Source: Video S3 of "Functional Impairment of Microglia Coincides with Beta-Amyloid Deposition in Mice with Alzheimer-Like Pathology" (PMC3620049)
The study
The authors use two-photon microscopy and acute brain slices to measure two functions of microglia, directed process movement and phagocytosis, in mice with Alzheimer-like amyloid pathology and in controls.

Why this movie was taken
It is the control recording of the slice laser-lesion assay. It shows an acute coronal cerebral slice (300 µm thick) from a 10-month-old Cx3cr1+/gfp mouse without the APPPS1 transgenes. Green is GFP expressed from the Cx3cr1 locus, which makes microglia visible. A small lesion was made by focusing the two-photon laser (800 nm) in the tissue; its position is not marked in the frames. Stacks of 60 µm (3 µm steps) were taken every minute for 60 min; the movie has 60 frames in a single panel. The recorded field was 307.2 × 307.2 µm, but the movie may be a crop, and there is no scale bar or clock. Whether the first frame is just before or just after the lesion is not stated.

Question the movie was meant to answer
How, if at all, do microglia and their processes behave over the hour around a laser lesion in a slice from a control mouse?

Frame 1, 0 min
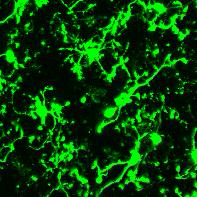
Microglia, the brain's resident macrophages, stand here in a living cortical slice, each made visible by GFP expressed from one Cx3cr1 allele while the other still makes the receptor. Neurons, astrocytes and vessels fill the dark spaces between them but carry no label. In intact brain, microglial somata stay largely in place while fine processes constantly extend and retract by actin remodelling, sampling the tissue. In other work, injured cells release ATP, astrocytes can amplify the signal, and microglia sense it and its product ADP through P2Y12, sending processes up the gradient to enclose the damage. The laser lesion tests that directed response, without amyloid as a complication.

At this moment the microglia show no common direction: several somata bear branches pointing many ways, and the region between the central cells is nearly free of processes. A faint, hazy patch there may be autofluorescent damaged tissue, and so the lesion, but could also be a dim, deeper structure. Many branches are thick with knobby ends, and a few bodies look rounded with few branches, so the cells are probably already somewhat reactive from slicing, though age or branches leaving the imaged volume could contribute. One frame cannot show motility.

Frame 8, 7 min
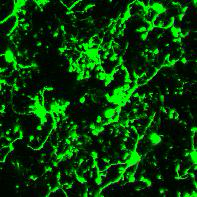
Microglia around the process-poor region are now polarising toward it, as expected if damaged tissue there is releasing an attractant. The central cell puts out a lobe from its inward-facing side by 2 min, which broadens into a cluster by 4 min, while the tip of its lower branch swells and divides. The upper cell replaces its long side branches with a dense tuft reaching inward, and the left cell's inward tuft widens. The upper and left somata stay put, so these cells are redeploying processes rather than migrating.

In other work, ADP acting on the Gi-coupled receptor P2Y12 draws processes to laser damage (PMC6916289), and deleting the receptor slows them in slices (PMC7769883); that is probably the mechanism here, with actin assembly driving the growth. Swelling or focus drift would not easily favour one side of several cells.

The faint patch, dimmer but still ahead of these tips, is now a stronger lesion candidate. The response is uneven: the two rounded bodies barely change, and the lower-right cell sends one branch sideways past the patch rather than at it, while an upright side branch that appears joined to this cell begins to lengthen inward.

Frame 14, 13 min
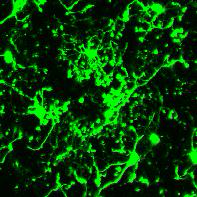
The microglia are now turning separate reaching branches into a shared front around the suspected lesion. The biggest gain is on its lower side, where scattered process tips gather from about 10 min into a nearly continuous band, joining the central cell's lower branch to the left cell's side. Their parent somata cannot be traced, so some probably lie deeper or farther away. The upper cell's tuft breaks into many bulbous, looped endings. The central cell's cluster broadens until it abuts the rounded body beside it, and the thick body it grew from loosens into tips as well, which suggests a swollen process ending more than a soma.

The left and upper fronts barely advance, so this phase is more branching and filling-in than inward travel, and the core stays open. Many cells converging on one place strengthens the case for a shared diffusible signal, probably ATP/ADP.

The lower-right cell's sideways branch is thinner and broken up by 13 min, fitting retraction, though it may have left the imaged volume. Meanwhile the upright side branch that appears joined to this cell keeps extending toward the core. The isolated rounded body near that cell remains unresponsive.

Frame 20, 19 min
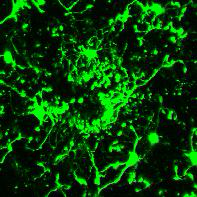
The microglia are consolidating their barrier, and the process-free core now has a clearer edge on its lower and right sides. The central cell's cluster creeps inward and thickens until it and the rounded body beside it form one wall, whose tips now reach the margin of the faint patch, though overlap in depth could hide a gap between the two. The lower band condenses and meets this wall. The left cell packs its inward tuft and, by 16 min, a bulb lies between that tuft and the small round body ahead of it.

Somata hold position, so the barrier is still built from processes. The left cell's rear branch thins toward its hooked end, and the upper cell's fine outer side branches become sparser; membrane and cytoskeleton are probably being redeployed inward, although focus drift could contribute.

Advance is uneven: the upper tuft only rearranges its bulbs and edges slightly inward, leaving the upper-left approach open. From farther out, the upright branch that appears joined to the lower-right cell sends a thin, beaded tip close below the lower band by about 17–19 min, so that cell probably senses the signal too. The isolated rounded body still does not respond.

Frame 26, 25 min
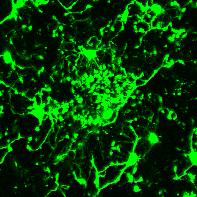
The microglia are now closing the core, moving from walling it off to filling it. It stays open until about 21 min, narrows from the lower and right sides by 23 min, and by 25 min small process tips occupy about half of it, and about half of the faint patch beside it. The upper tuft also pushes down to meet the right-hand wall. Residual ATP/ADP probably still guides the tips, though processes above or below the lesion could make it look more completely filled.

Somata still hold position. The rounded body in the wall stands out again, with a long branch skirting its outer side, so the wall looked solid through overlap rather than fusion. A dark pocket persists at the upper left while a fine process runs down its inner edge; it may be an unlabelled neuron or vessel that tips must go around.

Below the barrier, the upright branch that had reached toward the lower band shortens again, losing its thin beaded end first. The lower-right cell, to which it appears joined, is therefore withdrawing while nearer processes advance; perhaps the signal at that distance is falling. The isolated rounded body remains unresponsive.

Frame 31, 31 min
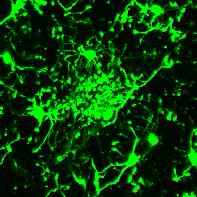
The microglia are now knitting their separate fronts into one dense mesh across the suspected lesion, with tips occupying roughly three-quarters of both the core and the faint patch. The left cell's inward tuft, still set apart at 25 min, loosens into many small tips that bridge to the central mass by 31 min. The lower band also shifts into the core, trailing fine, nearly parallel strands, so its tips belong to long processes reaching up from farther out. Below the upper cell's soma, slender stalks lead to denser endings farther in, consistent with membrane and cytoplasm being moved toward the tips while somata remain in place.

The upper-left pocket shrinks as fine processes enter or cross it, most clearly by 31 min. That argues against a solid unlabelled obstacle, although processes passing above or below could hide one.

Farther out, the upper-left cell's inward branch lengthens and divides near its tip, perhaps a late response to the spreading signal. The left cell's rear hook and the outward-pointing fork of the central cell's long process both disappear, fitting retraction or focus drift. The isolated rounded body remains unresponsive. Dense coverage suggests containment; it does not show phagocytosis.

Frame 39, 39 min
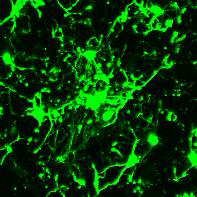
The microglia are now drawing their mesh into one compact plug, and they gather it on the faint patch seen from the start. Tips left of the core thin out from 32 to 35 min, the part of the mesh over the patch becomes solid by about 36 min, and open gaps surround the mass by 38 to 39 min. Most of the formerly open core empties again while the patch becomes almost completely covered, so the core was ground the tips crossed and the patch is probably the lesion itself. The upper cell, left cell and right-hand branch still reach the plug through narrower, beaded or straight processes, while fine strands below point toward it. The traceable somata stay in place, so a cell body crawling in is an unlikely source, although signal saturation hides individual tips.

The tips are probably homing on this small focus, where ATP/ADP release or contact with debris persists; adhesion between tips and actomyosin pulling could help pack them. Processes left behind have probably retracted or advanced inward.

The rounded body beside the core now stands clear of the plug, apparently bypassed, and the isolated one remains unresponsive. Engulfment cannot be judged.

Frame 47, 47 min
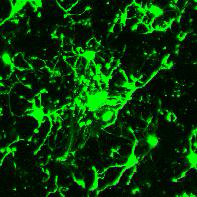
The microglia have reached a holding phase: the plug keeps nearly the same size and place over the faint patch, while processes feeding it continue to remodel. Bulbs of the upper cell's tuft crowd into the small gap above the plug, mostly filling it by 46 to 47 min, and the left cell's inward tuft splits into side twigs along a persistent link. Below the plug, a bulb among the fine strands moves inward and settles beside a second one by about 43 min, so some tips are still arriving. Attractant is probably now weak or confined to the plug, with adhesion or local debris holding tips there, although saturation would hide turnover inside.

Farther out, the microglia look more exploratory. The upper-left cell's branches form longer, curving arcs, and a short process on the inward side of the lower-right cell becomes star-shaped. That cell's long lower branch loses its outer half from about 41 min, leaving a faint thread. From about 42 min a thin filament spans the gap between its upper branch and the branch skirting the rounded body; which cell sent it cannot be told. These mixed directions suggest surveillance alongside containment, though focus drift could alter fine branches.

Somata still hold position, and the isolated rounded body remains unresponsive.

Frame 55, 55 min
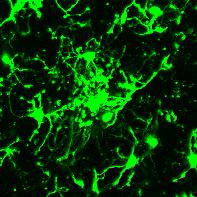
The microglia are still holding the lesion, and the plug keeps its place and size while its margin is rebuilt. Its outline is smooth until about 52 min, then turns ragged by 54 to 55 min as small tips crowd the gaps toward the upper and left cells; the patch beneath stays fully covered, so this is rearrangement rather than release. The left cell's link, twiggy at 47 min, consolidates into a sturdier, more continuous process by about 51 to 52 min. Contact is therefore being maintained while tips at the edge turn over, probably because adhesion and any remaining attractant are local; a small focus shift could also roughen the edge.

Farther out, extension and retraction continue in mixed directions, supporting surveillance. The upper-left cell loses its curving arcs and keeps a straighter branch, and the left cell lengthens a short rear process. The star-shaped process on the lower-right cell reshapes into a single hook joined to its soma, while the faint thread beyond its lower branch disappears. The thin filament breaks near the skirting branch by about 52 min, and only a stub persists beside the lower-right cell, so it was a brief probe or contact. Somata stay in place.

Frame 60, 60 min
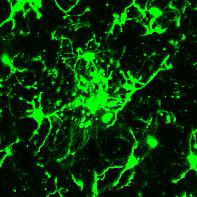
The microglia end the hour still holding the lesion, with processes rearranging around the plug rather than withdrawing. The plug keeps its place and ragged edge without dispersing. The upper cell's tuft gathers into thicker clumps around small open pores, and the left cell's link persists. Below the plug, the pair of bulbs already there becomes a cluster of rounded bulbs from about 57 min. Fine stalks lead to them from the strands below, so they are probably process tips waiting at the margin; phagocytic cups are possible, but no cargo is visible.

Farther out, the lower-right cell's hooked process thins at about 56 min and is gone by about 57 min, ending a probe that had kept changing shape beside the soma.

Over the hour, these control microglia sent processes to the suspected lesion within minutes, spread a mesh over it by about 25–31 min and gathered onto the faint patch by 36–39 min, while the traceable somata stayed put. That fits P2Y12-guided containment, although this recording does not test the receptor. Recruitment was uneven: a branch that appears joined to the lower-right cell reached inward and then withdrew, and the isolated rounded body never joined.

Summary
Microglia contain injury by sending out processes, probably up a gradient of ATP/ADP sensed through P2Y12. In other work, deleting this receptor slows processes moving to laser damage in slices, though in vivo some still converge more slowly without it (PMC7769883); this movie does not test it. At 0 min branches show no common direction. By 4–7 min the central, upper and left cells polarise toward the suspected lesion, and by 13–19 min bulbous tips form a front around an open core. Tips fill about half the core by 25 min and three-quarters by 31 min. They then leave most of it and gather on a small, faint patch visible from the first frame, covering it almost completely by about 36 min as a compact plug. Until 60 min the plug holds its place while its edges and feeding processes remodel, and processes farther out extend and retract in mixed directions.

The upper, left and lower-right somata and both rounded bodies hold position, apart from slow drift shared by the field. The central cell's thick body does not last: it opens into process tips from the first minutes and has largely loosened by 13–19 min, so it was probably a swollen process ending rather than a soma.

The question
Control microglia respond strongly: nearby cells direct processes to one site within minutes, mesh over it by about 25–31 min, compact there by 36–39 min and maintain contact to 60 min. Recruitment is uneven. An upright branch that appears joined to the lower-right cell reaches toward the site until about 19 min and then withdraws, and the isolated rounded body never joins.

The movie answers this partly. Convergence is clear from the 0, 13 and 31 min frames, and compaction and holding from 39, 47 and 60 min. The lesion is unmarked, but the plug settles on the faint patch. In the study's in vivo control recording, processes likewise gather on a faint spot seen at the start, and lasers leave autofluorescent cores in other slices (PMC7769883), so the patch is probably the lesion, made before the first frame. The delay from lesion to response remains uncertain. One slice cannot give typical rates, and no amyloid comparison or phagocytosis is shown.

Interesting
1. The central cell's thick body turns into process tips while its long branch persists. It was probably a swollen ending whose cytoplasm flowed inward; the smooth, motionless rounded body beside it might be a soma, but its link to that branch is not resolved. I am confident that the thick body opens up, less so about what it was. A nuclear label with sparse membrane labelling, followed in 3D, would tell.

2. Processes first cover a wide area, then abandon most of the core as they pack onto the patch. The attractant source could shrink, or adhesion and actomyosin pulling could tighten containment. The two-step pattern is clear; its mechanism is a guess. Blocking myosin II after coverage while imaging an extracellular ATP sensor would test both.

3. The lower-right cell, only slightly farther from the plug than the left cell, seems to answer briefly and then withdraw, while the isolated rounded body, at a similar distance, never responds. They could differ in receptor level, health, depth or identity, and the signal may fade with distance. I am fairly sure of the difference in this view, less sure which cell owns the upright branch. Local ATP puffs, then P2Y12, viability and macrophage-marker staining, would test it.

